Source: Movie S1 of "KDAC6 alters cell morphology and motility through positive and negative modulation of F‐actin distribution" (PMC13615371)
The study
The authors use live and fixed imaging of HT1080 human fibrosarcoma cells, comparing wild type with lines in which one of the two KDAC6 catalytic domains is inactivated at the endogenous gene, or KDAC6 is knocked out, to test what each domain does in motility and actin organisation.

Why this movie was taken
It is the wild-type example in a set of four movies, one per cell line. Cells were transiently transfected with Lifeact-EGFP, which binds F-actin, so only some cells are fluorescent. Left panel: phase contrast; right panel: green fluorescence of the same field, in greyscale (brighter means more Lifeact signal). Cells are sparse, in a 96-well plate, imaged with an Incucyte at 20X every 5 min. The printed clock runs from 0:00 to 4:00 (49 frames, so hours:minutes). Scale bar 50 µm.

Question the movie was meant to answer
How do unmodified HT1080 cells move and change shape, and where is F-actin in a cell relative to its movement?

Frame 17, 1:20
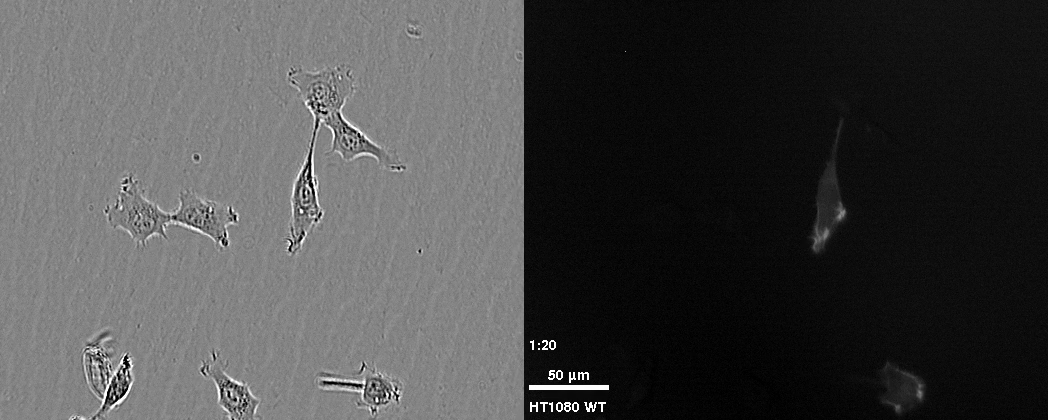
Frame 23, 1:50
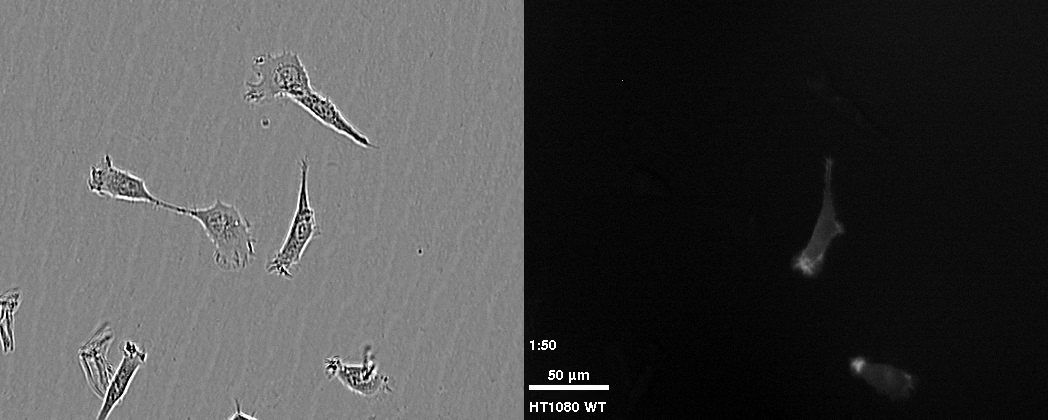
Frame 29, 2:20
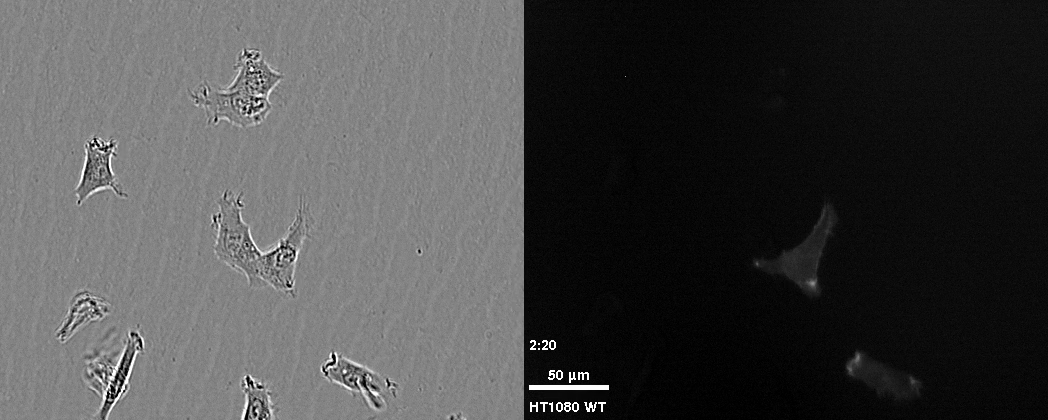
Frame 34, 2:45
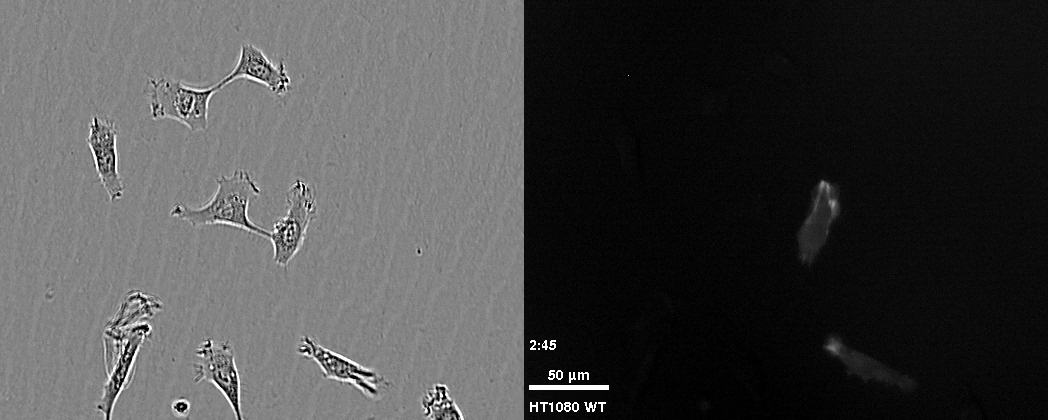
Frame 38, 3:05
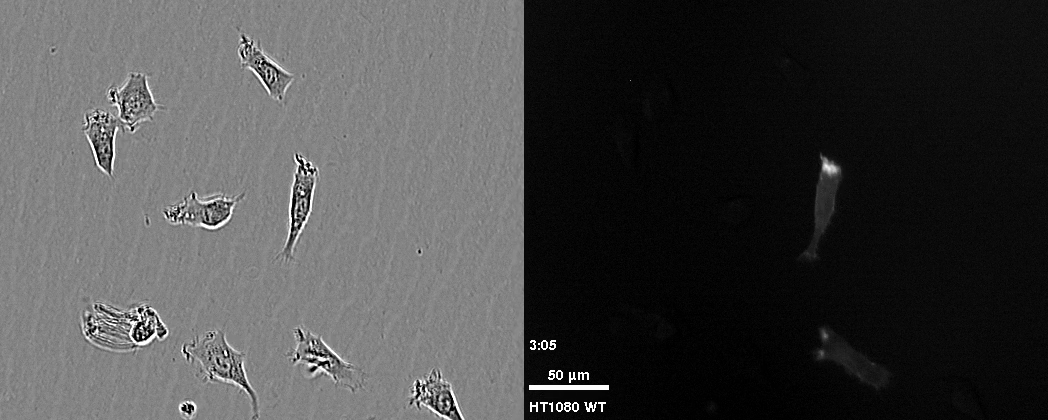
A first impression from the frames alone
The slower Lifeact cell lengthens and shortens in a nearly regular rhythm of about 20-25 min. Frames: by rough estimate from the contact sheets, the cell is most compact near 1:20, 1:45, 2:10, 2:35, 2:55 and 3:35, and stretched near 1:35, 2:00, 2:20, 2:45, 3:05 and 3:45-4:00. The first four gaps are 20-25 min; the last is about 40 min. The F-actin focus is generally bright when the cell is short and dimmer when it is long. The notes describe repeated extension and retraction but not a rhythm. Inference: this may be a relaxation oscillator in which stretch builds tension, rear adhesions fail and the tail re-extends, with slow drift toward the F-actin-rich end. Thickness changes could produce the brightness alternation.

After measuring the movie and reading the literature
One cell's tail repeatedly pulls in and re-extends
One wild-type tumour cell shortened and lengthened every 20-30 minutes for about two hours, mostly by moving its tail, but the beat is not statistically secure, none of the six other fluorescent cells tested (0 of 6) had a significant one, and its brightening when short is mostly the same label packed into a smaller area.

The tests a rhythm needs did not support one. Over the whole track this cell's periodicity does not beat autocorrelated noise (p 0.16), 0 of 6 other Lifeact cells show a significant period (one wild-type, five mutant), and myosin inhibition, tension readout and faster imaging are unavailable.

The swings themselves are real. I outlined the slower wild-type Lifeact cell in all 49 frames at two thresholds. It stayed near 50 um long for the first hour, then varied between about 34 and 64 um. Minima at frames 16, 22, 27, 32, 36 and 44 are 30, 25, 25, 20 and 40 min apart; maxima at 20, 24, 29, 34 and 38 are 20-25 min apart, close to the reader's times.

In frames 17-38 a 24-min sinusoid explains 74% of the variance, but that stretch was picked for looking regular. Letting noise choose its best 22-frame window gives p 0.035 or 0.098 depending on the null, before correcting for seven cells. The lenient shuffled null also flags two mutant cells over whole tracks, at 41 and 44 min. The windowed test is borderline even here, so the other cells are weak nulls. Each cycle is four or five samples.

Over frames 17-44 length steps follow the rear (r = 0.96). The rear moves backwards in 5 of 6 main lengthenings; in one of those the front also contributes, and the first lengthening is front-driven, with a switch of polarity. Rear Lifeact is raised in 3 of the 5 rear extensions and not in 2. Some extensions therefore look like renewed rear protrusion, which the stretch-and-fail picture does not predict, but others lack that sign. One 6CD1m cell also retracts and re-extends its tail, without a beat.

The brightness alternation is mostly geometry: total signal is constant (CV 2.6%), area varies 17%, mean brightness goes as area to the power -1.08. Front focus relative to mid-cell is unrelated to length in frames 17-44 (rho 0.02), although another definition gives rho -0.31, p 0.06.

Rods ride on this cell and swing about it, so a mechanical effect is not excluded. What drives retraction is untested.

The parts of the paper I read do not report length over time; supplement pages 1-2 show blots and centroid tracks; Fig. 3 could not be displayed. The nearest opened paper reports periodic end contractions in fibroblasts in 3D. What is left is one suggestive cell showing a familiar kind of behaviour.

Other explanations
1) True relaxation oscillator (stretch, tension, rear failure): about 10%. For: even gaps for part of the track and abrupt shortenings, e.g. 64 to 34 um between frames 34 and 36. Against: no lasting period; 0 of 6 other cells; 5 of 6 lengthenings include backward rear movement, which front-driven stretch of a stuck tail does not give. Mechanism untested. 2) External load: refractile rods sit on this cell and swing between frames, about 8%. Against: rods are also there in the quiet first hour (supplied sheets). Not excluded. 3) Segmentation, clipping, focus or repeated frames: about 2%. Two thresholds agree, total signal is constant, the outline stops at row 416 of 420, no repeated frames. 4) Contact with another cell or a polarity switch starting the swings: a polarity switch is seen at frames 16-20, cause unknown; about 2% as a full explanation. 5) Aliasing of a faster cycle by 5-min sampling: applies to any rhythm reading, not excluded. 6) Focus brightness cycling with length: not supported beyond area dilution, though one definition gives rho -0.31, p 0.06.

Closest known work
Nearest opened: PMC9395190 (passages): NIH3T3 fibroblasts in 3D matrix show periodic contraction-extension at front and back (8.5 and 7.8 min in migrating cells), and cytoplasts reverse about every 36 min. Same: repeated contraction-extension at cell ends. Differs: 3D, matrix deformation, many cells, other period. What is left as new: at most one flat-cultured HT1080 cell with 20-30 min gaps carried mainly by the rear. PMC7380942 (passages): RhoA bursts at the rear cause tail retraction at the end of a movement cycle; signalling, not length cycles. PMC11378911 (passages): excitable Rho with delayed myosin feedback in endothelial cells; protrusion-retraction, not whole-cell length. PMC9090490 (passages): T-cell shape oscillation, about 100 s, amoeboid in 3D. Search results only, not opened: PMC7153896 quasi-periodic pole-to-pole migration on microlanes; PMC6863396 rear retraction; PMC8942371 and PMC10724141 protrusion-retraction cycles. From memory only, so leads: HT1080 periodic migration after zyxin depletion in 3D (searched, not found); retraction-induced spreading in fibroblasts.

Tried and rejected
Lifeact focus cycle: mostly area dilution; one definition leaves a weak trend (p 0.06). Bottom clipping and repeated frames: rejected. Front-driven stretch as the source of lengthening: not the whole account in 5 of 6 episodes, but it does explain the first, frames 16-20. Phase-contrast texture segmentation of unlabelled cells (tracks in three movies, all p at least 0.10) is not counted as a null: on the focal cell itself it missed the known swings (p 0.63), rods corrupting the outline. Tracker runs in checks gave no output and were replaced by a check. The second 6KO cell was used only to frame 47 (before division); edge-cut cells were excluded.

